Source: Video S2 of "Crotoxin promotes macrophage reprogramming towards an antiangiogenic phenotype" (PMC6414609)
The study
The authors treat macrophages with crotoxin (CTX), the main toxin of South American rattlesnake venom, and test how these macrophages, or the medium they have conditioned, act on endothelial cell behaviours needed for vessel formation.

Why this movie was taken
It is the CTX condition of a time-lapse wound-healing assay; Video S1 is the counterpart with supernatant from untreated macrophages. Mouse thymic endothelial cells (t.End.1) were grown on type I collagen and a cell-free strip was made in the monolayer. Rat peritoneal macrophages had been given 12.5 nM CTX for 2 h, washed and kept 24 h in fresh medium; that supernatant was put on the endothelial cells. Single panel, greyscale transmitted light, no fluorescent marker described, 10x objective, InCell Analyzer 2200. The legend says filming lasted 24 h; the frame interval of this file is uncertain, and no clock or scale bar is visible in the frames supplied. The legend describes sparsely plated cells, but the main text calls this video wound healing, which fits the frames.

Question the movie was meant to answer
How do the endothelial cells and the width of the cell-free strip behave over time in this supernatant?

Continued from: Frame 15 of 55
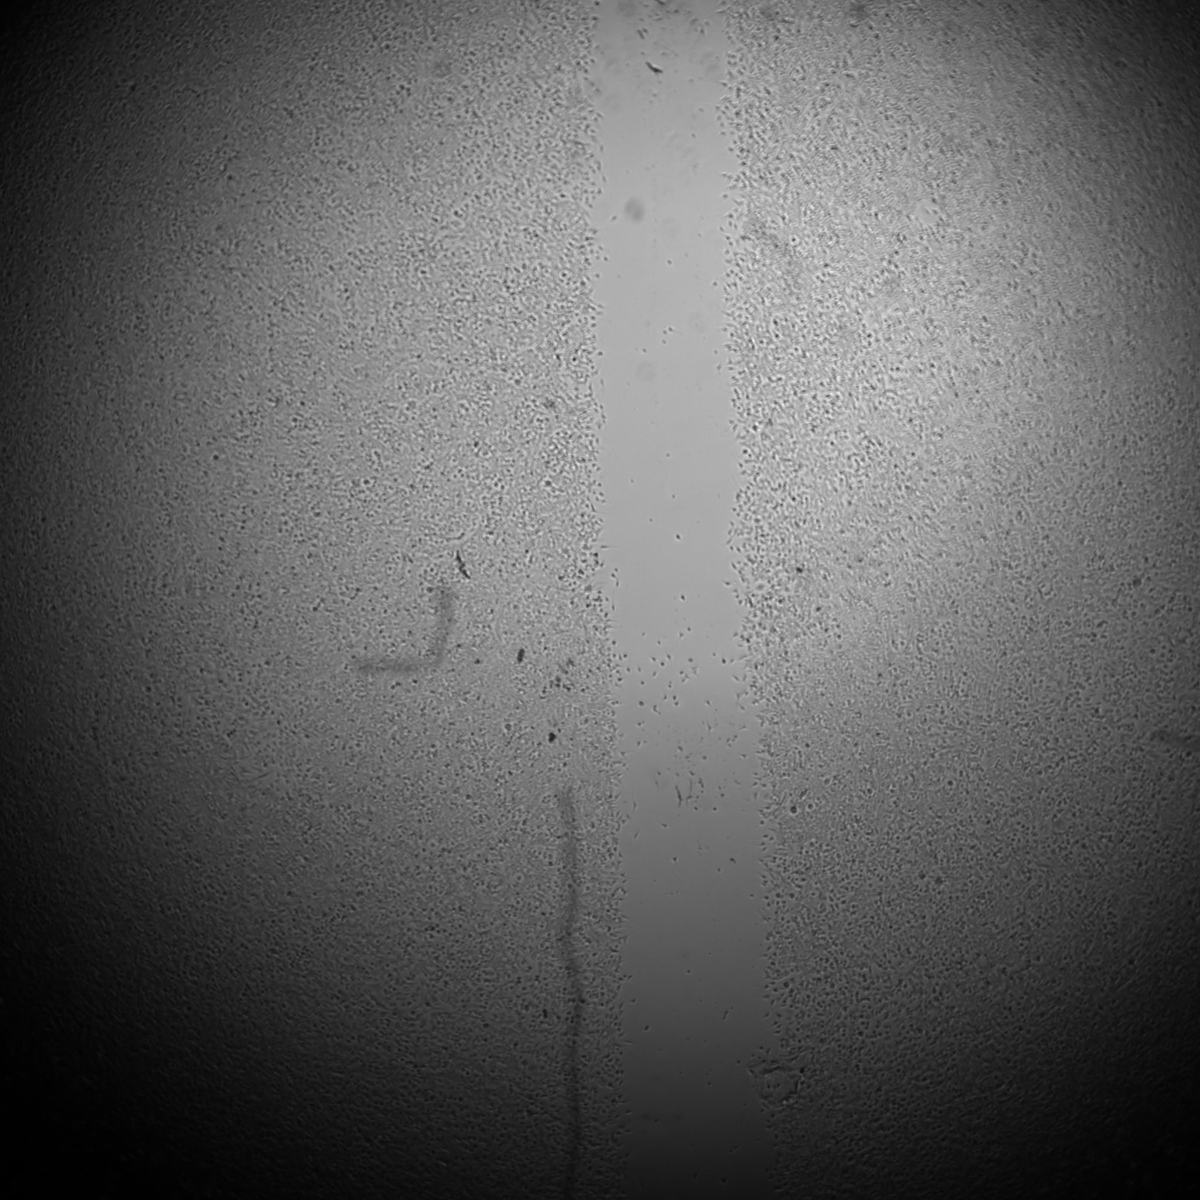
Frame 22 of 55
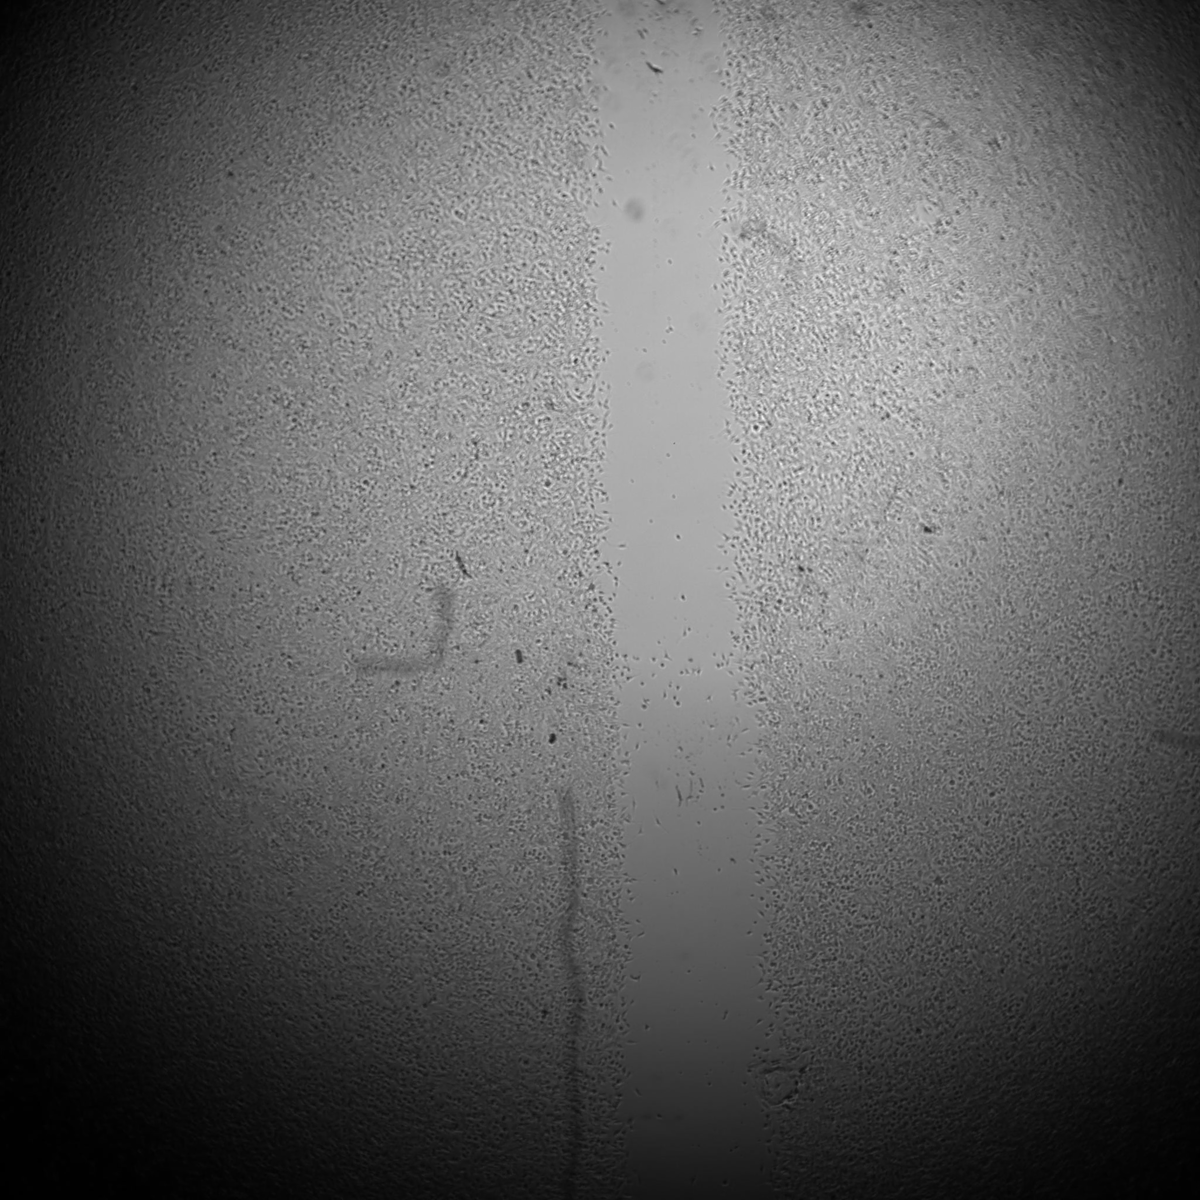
The endothelial sheet keeps advancing from both sides at about the same slow pace. Along both margins, more cells sit ahead of the sheet, a few with bare collagen behind them, so the border is more ragged. The strip loses another 5–7% of its starting width over these seven frames and is now roughly a fifth to a quarter narrower than at the start, clearly more than edge roughness.

The margin of the denser cells has moved inward as well as the scattered cells ahead of it, so this is not only a few escaping individuals. The front cells probably grip the collagen and pull themselves forward, and their immediate neighbours follow or spread into the ground gained. Rows several cells behind the edge hardly shift, so the pull does not seem to travel far into the sheet. In other endothelial monolayers, leader cells head coherent clusters to which followers align (PMC4776176); no such clusters are resolved here.

Most isolated bodies in the strip still hold their places. This slow pace is compatible with macrophage products restraining migration, but equally with a slow baseline.

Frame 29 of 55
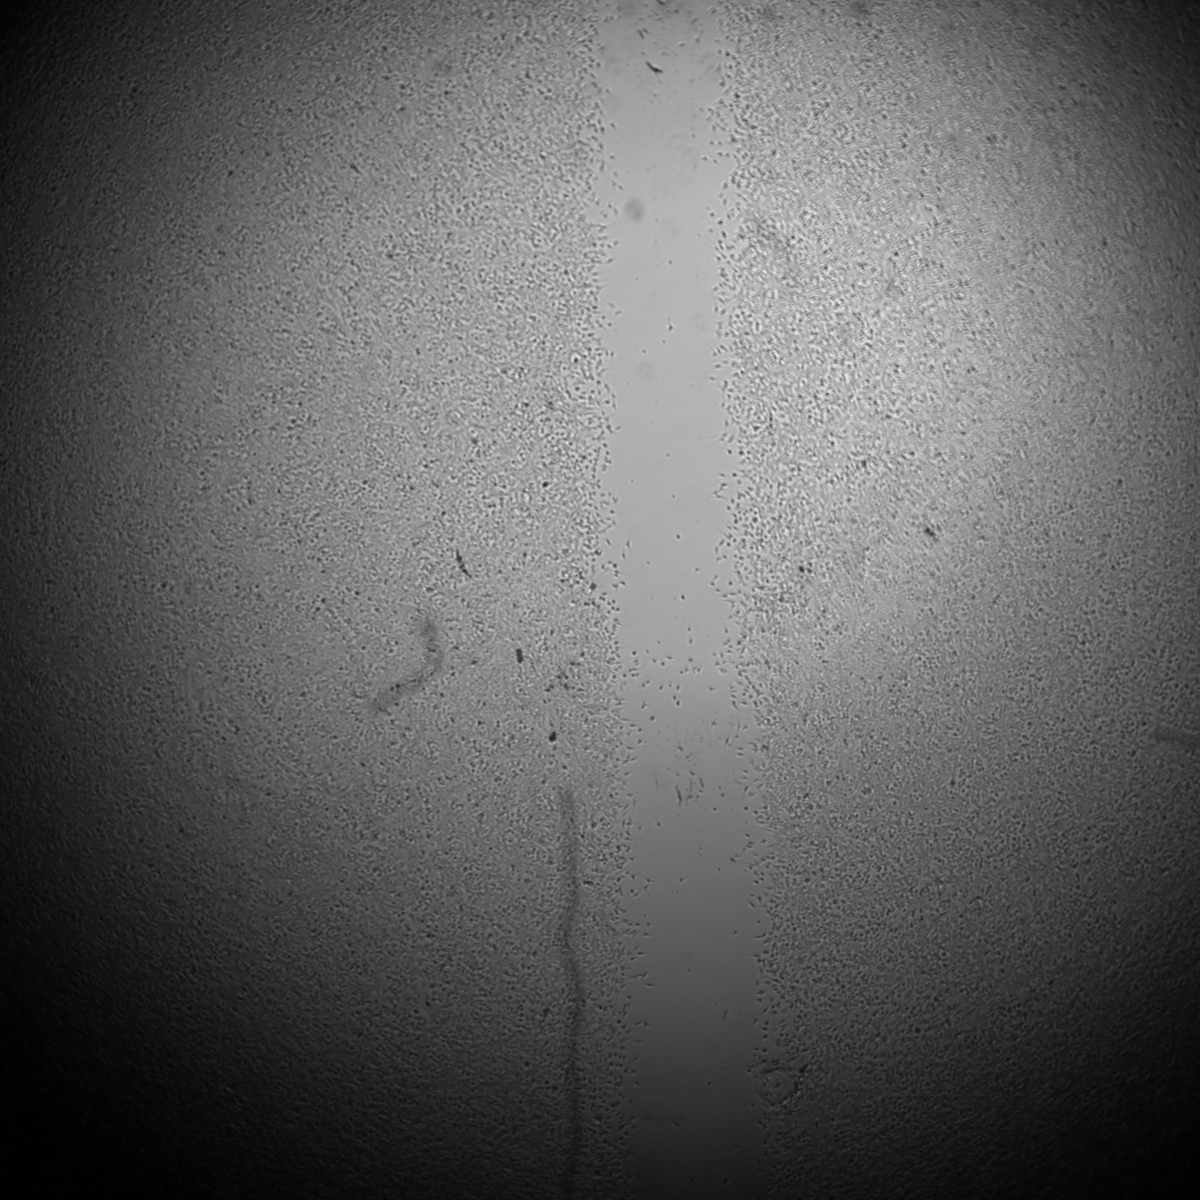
The endothelial sheet keeps creeping forward from both sides, led by loosely spaced edge cells, and gains at least as much as in the previous interval. More of them now sit ahead of the dense sheet, some well out on bare collagen, and the strip has lost another 5–10% of its starting width. Some stretches of margin have several cells projecting, with fine processes reaching into the strip, while others have moved less.

Because forward steps persist on both margins, edge cells do achieve net adhesion and traction; simple back-and-forth probing should give no gain. The gaps behind some front cells suggest that they move partly independently, with weak junctional pull on followers, although thin contacts would not be resolved here. Rows several cells deeper stay in place. Spreading or division behind the edge could also contribute.

Most isolated bodies in the strip remain in place and do not build islands, but one detached cell near a margin is crawling toward the middle on its own, so contact with the sheet is not required for movement. About halfway through the file, roughly two thirds to three quarters of the strip's original width is still open; whether macrophage products slow this closure cannot be judged from these frames.

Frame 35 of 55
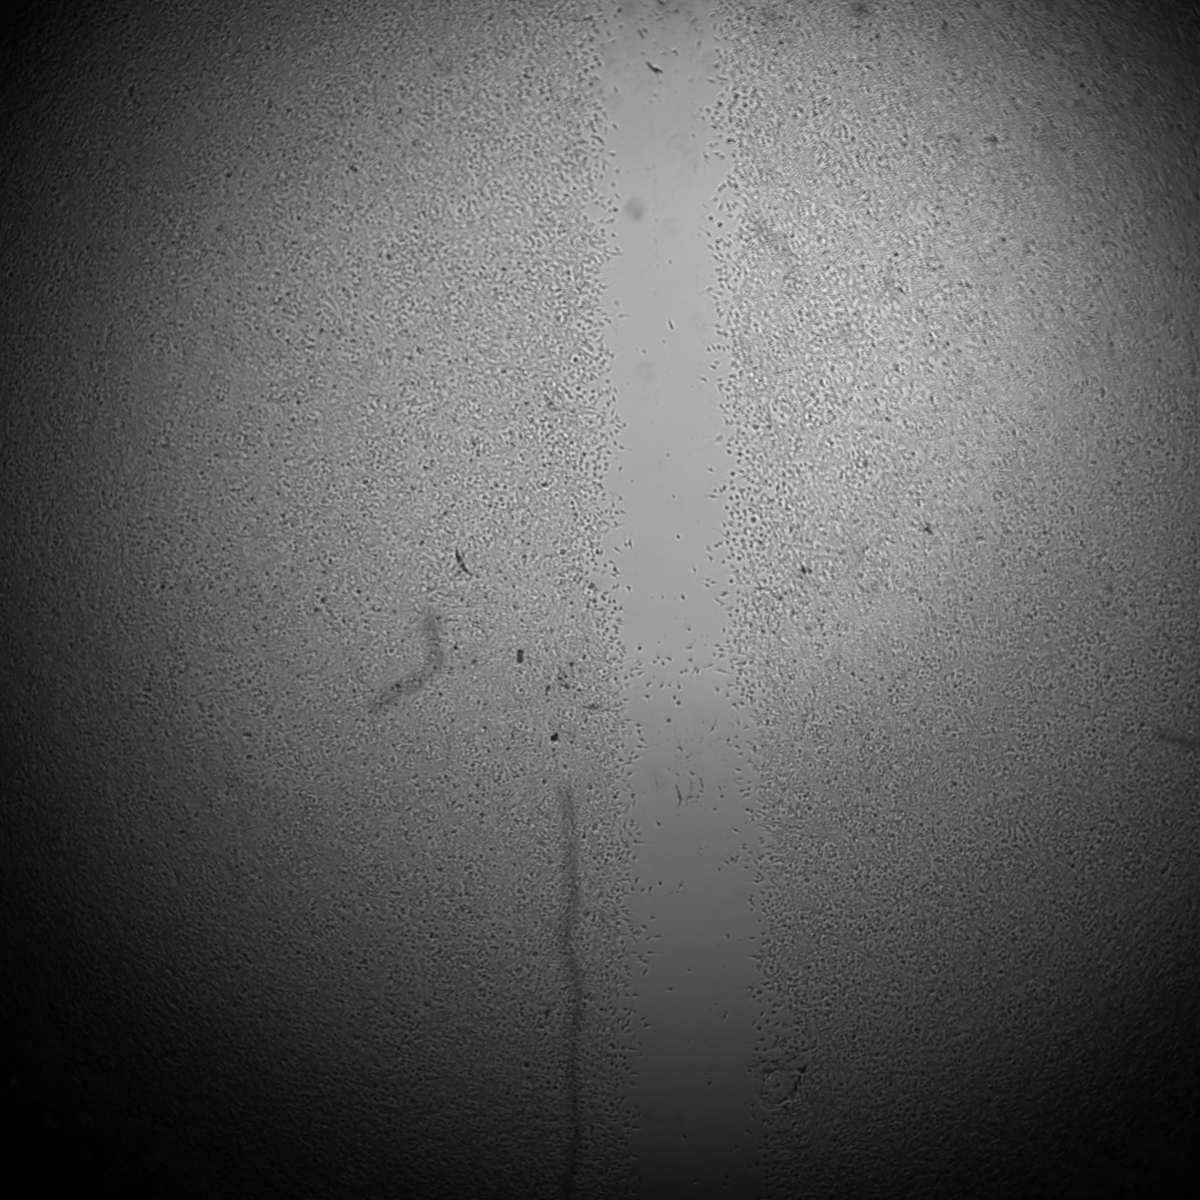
The endothelial sheet keeps creeping inward at about its earlier slow pace, still by edge cells moving out loosely ahead of a dense front. Over these frames the strip narrows by perhaps another 5–10%, gradually and from both sides. More small, tilted or elongated cells now lie on bare collagen just beyond each margin, with cells close behind them.

The edge has therefore become a fringe of separated cells grading into the packed sheet. This suggests that single cells generate net traction on collagen while their junctions to followers stay weak or turn over quickly. Low-contrast lamellae could still link cells that look separate. Followers seem to fill in some of the ground gained, so the front does not simply shed cells, though crowding or division behind it could contribute.

Most isolated bodies inside the strip remain where they were. Motility clearly persists in this supernatant; whether crotoxin-treated macrophages have restrained its speed or coordination remains open without the control.

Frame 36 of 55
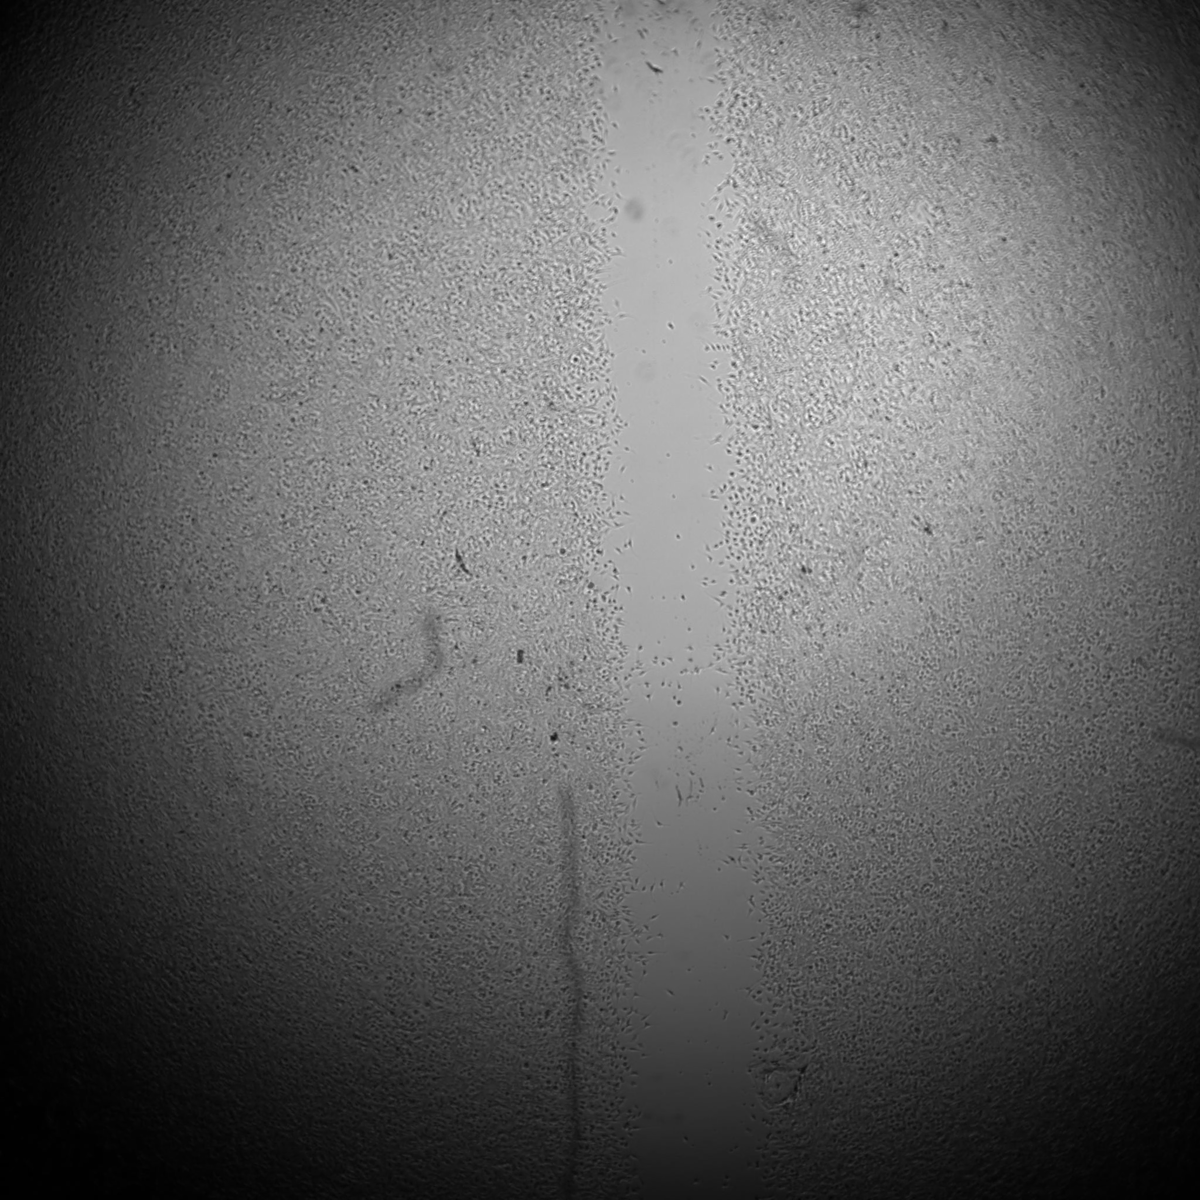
The endothelial sheet makes no measurable advance over this single step. Both margins keep essentially the same outline and the strip the same width, which fits a slow creep whose gain per frame is smaller than the edge roughness.

Individual cells are still active within that stable border. Several fringe cells change tilt or length slightly while staying almost in place, and one isolated body well out in the strip goes from elongated to more compact without shifting. That body is therefore probably a living, attached cell that has pulled in an extension, perhaps through actomyosin contraction outpacing actin-driven protrusion, although turning or a small focus change could look similar. Shape change without displacement suggests that protrusion and retraction nearly balance over one interval, so net progress emerges only over many frames.

The dense rows behind the edge show no resolved coordinated movement. This step says nothing new about whether the macrophage supernatant restrains migration.

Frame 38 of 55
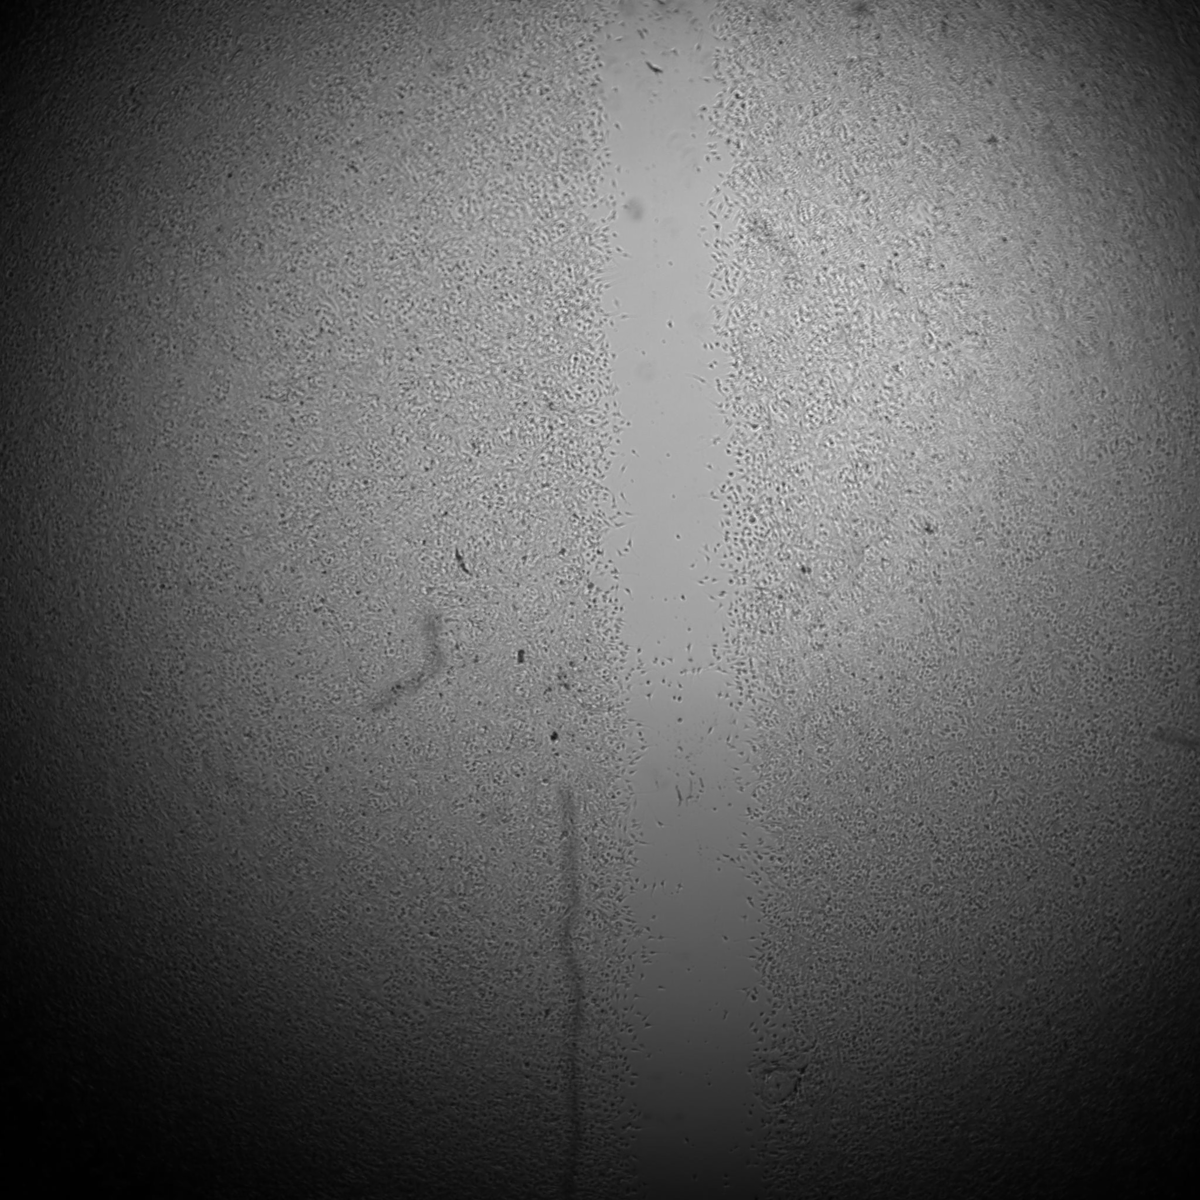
The endothelial sheet gains only slightly over two frames, while single fringe cells crawl and change shape on the bare collagen. The strip loses roughly 1–2% of its starting width, and rows several cells behind the edge do not shift toward it.

The clearest advance is by one slender cell well ahead of a margin, which moves about one compact-cell spacing farther into the strip and is now separated from the sheet by bare collagen. Others stretch with little displacement: one cell just ahead of the opposite margin goes from a short, dark body to a thin, pale streak, and a cell on the border draws out a slender extension into the strip. Probably the front of each cell extends and grips collagen while its rear stays attached, so the cell lengthens and thins before it can haul itself forward. Slow rear release would make advance stepwise.

Most isolated bodies in the strip stay put. Individual motility therefore clearly persists in this supernatant, but over so short an interval it produces little closure.

